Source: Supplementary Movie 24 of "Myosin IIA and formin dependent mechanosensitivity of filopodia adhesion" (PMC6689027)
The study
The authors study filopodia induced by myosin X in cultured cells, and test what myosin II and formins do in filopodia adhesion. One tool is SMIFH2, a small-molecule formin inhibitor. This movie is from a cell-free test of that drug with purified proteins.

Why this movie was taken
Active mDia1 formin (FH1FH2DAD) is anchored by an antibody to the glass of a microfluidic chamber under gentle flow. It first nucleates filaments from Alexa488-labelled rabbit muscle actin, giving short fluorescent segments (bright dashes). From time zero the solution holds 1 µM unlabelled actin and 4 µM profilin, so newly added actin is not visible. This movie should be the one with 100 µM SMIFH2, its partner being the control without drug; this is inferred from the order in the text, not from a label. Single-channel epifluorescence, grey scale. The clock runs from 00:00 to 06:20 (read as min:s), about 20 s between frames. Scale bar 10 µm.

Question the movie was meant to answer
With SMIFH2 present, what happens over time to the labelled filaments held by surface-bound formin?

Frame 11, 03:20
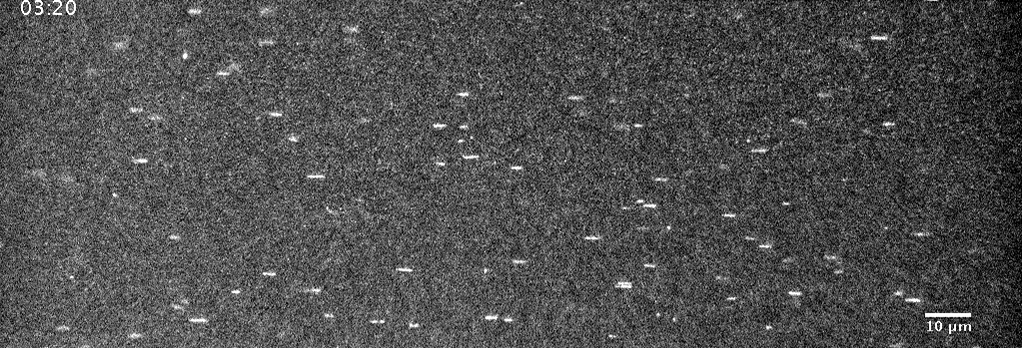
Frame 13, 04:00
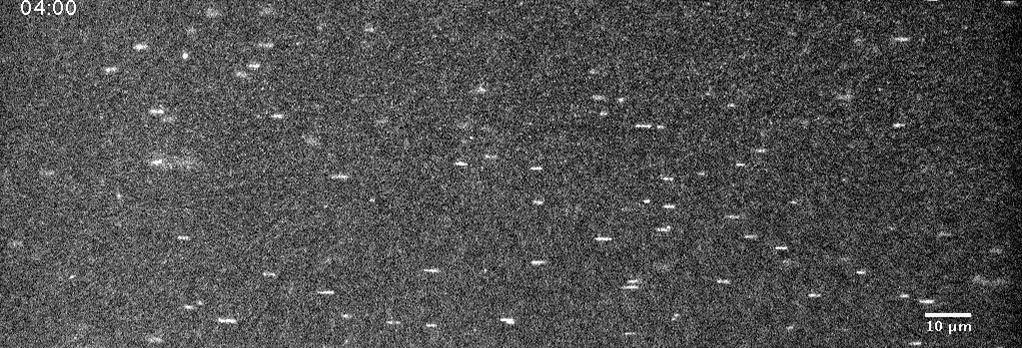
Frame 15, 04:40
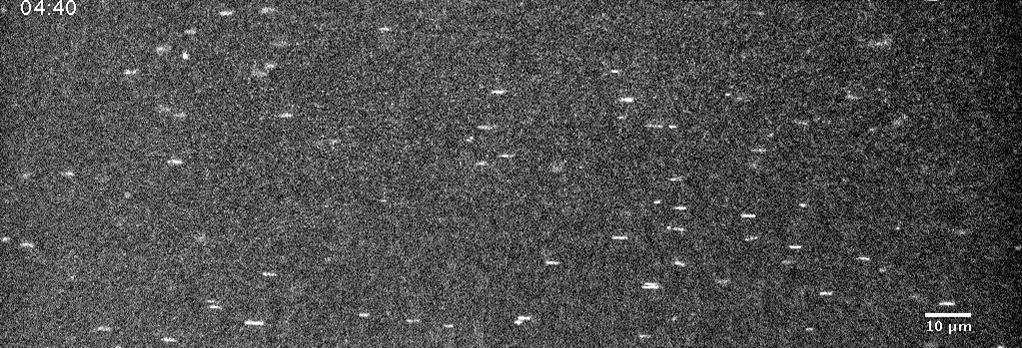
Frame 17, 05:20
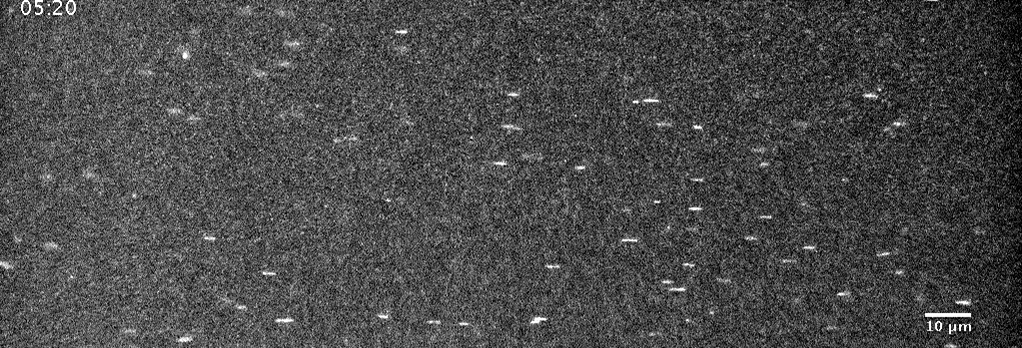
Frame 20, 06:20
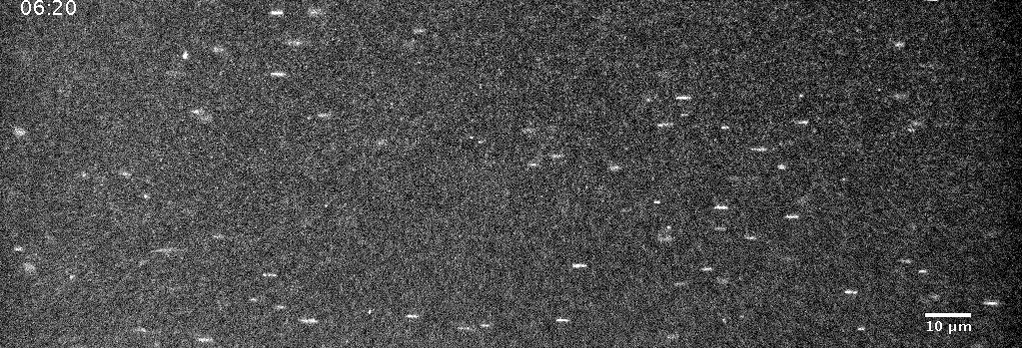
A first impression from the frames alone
A steadily growing filament halts for about 80 s, is blurred for part of the halt, then starts to move again. Frames: this label advances about 1.5 µm per 20 s up to 04:00. It then shows essentially no net advance to 05:20, being blurred at 04:20 and 04:40 and sharp again at 05:00 and 05:20 in the same place, and it moves slightly on by 05:40. A label pinned flat to the glass should stay sharp. The blur therefore suggests that the labelled end was free for part of the halt, leaving a formin pause, pinning upstream in the unlabelled part, or a tilt that hides growth. Inference: a reversible stall of a formin that keeps its grip would be a drug-relevant state that is neither slowing nor release.

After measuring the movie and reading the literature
Filament stops and restarts, but without drug too
One actin filament held by a surface-bound formin really does stop lengthening for about 80 seconds and then carries on, but several filaments in the drug-free control movie do the same, so the halt by itself is an ordinary stall of this assay and not evidence of a drug effect.

Two tests that would settle the cause cannot be run here: imaging the anchor or the newly added actin, and replicate movies. There is one movie per condition.

In this assay a formin fixed to the glass adds unlabelled actin at the filament's base, so the short fluorescent tip is pushed downstream as the filament grows. If the tip stops, growth has stopped or something holds the filament.

The first reader's halt is real. The label at y about 123 px advances about 1.3 µm per 20 s up to 04:00, stays within about 0.5 µm from 04:00 to 05:20, then advances again. The blur is also real: at 04:20 and 04:40 the peak halves and the label tilts while its total light is kept, as expected of a swinging tip. Other labels keep advancing, so flow, actin supply and frame handling are not to blame. The same filament had already paused for 40 s near the start.

The suggested meaning, a drug-relevant reversible stall, does not survive the control. Without SMIFH2, 7 of 150 tracked labels stop for 80 s or more and restart (6 after merging a likely double count). The clearest stops for 140 s and resumes at its old pace. Over matched 15-frame windows, halts of 80 s or more occur in 4 of 83 mobile tracks with drug and 10 of 150 without. The rate ratio is 0.70, but its interval, 0.16 to 2.4, is wide. My growth rates, 30.8 and 32.4 subunits/s, lie within the spread of the paper's 32 and 35, which supports the tracking.

Some numbers point the other way. Fewer halts resume with drug (3 of 10 over 20 frames; 7 of 10 in control over 15), and the late halted fraction is about 0.1 against 0.05. Loss of moving filaments, censoring and tracking errors could produce this. It would concern lasting stalls, not the reversible one proposed.

The cause is untested. No jump recovers the missed growth, which suggests that growth itself paused; restart at growth speed suggests the formin kept its grip. Adhesion near the anchor is my preferred account; an intrinsic formin pause remains possible. A neighbour slowed at about the same time, but nearby pairs do not generally halt together.

The source paper reports mean speed and detachment, not stalls. An earlier eLife paper with this assay design excluded filaments that stuck or, with anchored formins, appeared to stall, and growth pauses are described for side-tethered filaments. This is a correctly seen, ordinary stall, useful mainly as a caution to check the control.

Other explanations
1. SMIFH2-specific reversible formin stall (about 7%). For: it occurs in the drug movie. Against: 7 of 150 control tracks stop for 80 s or more and restart.
2. Intrinsic drug-free mDia1 pause (about 30%). For: no catch-up, same speed before and after in the clean control cases. Against: not separable from anchor sticking.
3. Pinning upstream with growth hidden as slack (about 8%). Against: no jump recovering 29 px here, or 69 px in the control example. Slow release is not excluded.
4. Entanglement with a neighbour (about 10% for this event, overlapping the surface account). For: a label 7 px below slows at x about 866-872 in frames 11-15 and resumes. Against: nearby pairs show no convincing excess of shared halts (main 4 observed against 2.7 or 4.8 expected; control 5 against 4.9 or 6.0).
5. Different filament after the halt (under 3%). Against: same x, y and similar size in frames 13, 16 and 17.
6. Field-wide flow, drift or frame artefact (under 1%). Against: other labels keep moving.

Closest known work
PMC5969902 (opened), nearest: same assay design (mDia1 FH1FH2DAD anchored by anti-His, microfluidic flow). It says filaments that seemed to stick to the surface or, with anchored formins, 'appeared to stall' were excluded. Same: stalls of anchored-formin filaments without SMIFH2. Differs: no duration, frequency or restart in the passages read; its movies were not seen. What is left here is only a rough frequency and duration.
PMC4375888 (passages opened): barbed ends grow at constant velocity with occasional pauses; it says earlier TIRF pauses were attributed to artefacts. Differs: side-tethered filaments, no anchored formin or flow.
PMC7109186 (passages opened): method review; filaments held a few hundred nm above a passivated surface. No stall passage returned.
PMC8121067 (passages opened): cites this paper for SMIFH2 detaching filaments; no pauses in passages returned.
PMC5698482 (title and opening only): mDia1 senses force and torque; a lead only.

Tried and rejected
Field-wide stop: rejected, median step unchanged. Blur as a mark of halting: not supported; dim steps 3.6% (halted) vs 2.5% (moving) with drug, 1.7% vs 4.0% in control. Neighbour clustering: no convincing excess; distant pairs in the drug movie do share more halted frames than expected (205 vs 165), which follows the late rise in halted labels. Hidden slack: no jump. Excess of halts with drug: none at 40, 60 or 80 s windows. Left open: lower resumption and higher late halted fraction with drug, confounded by loss of moving filaments, censoring and crowded tracks. Could not be run: labelled-anchor or labelled incoming-actin test, replicate movies.

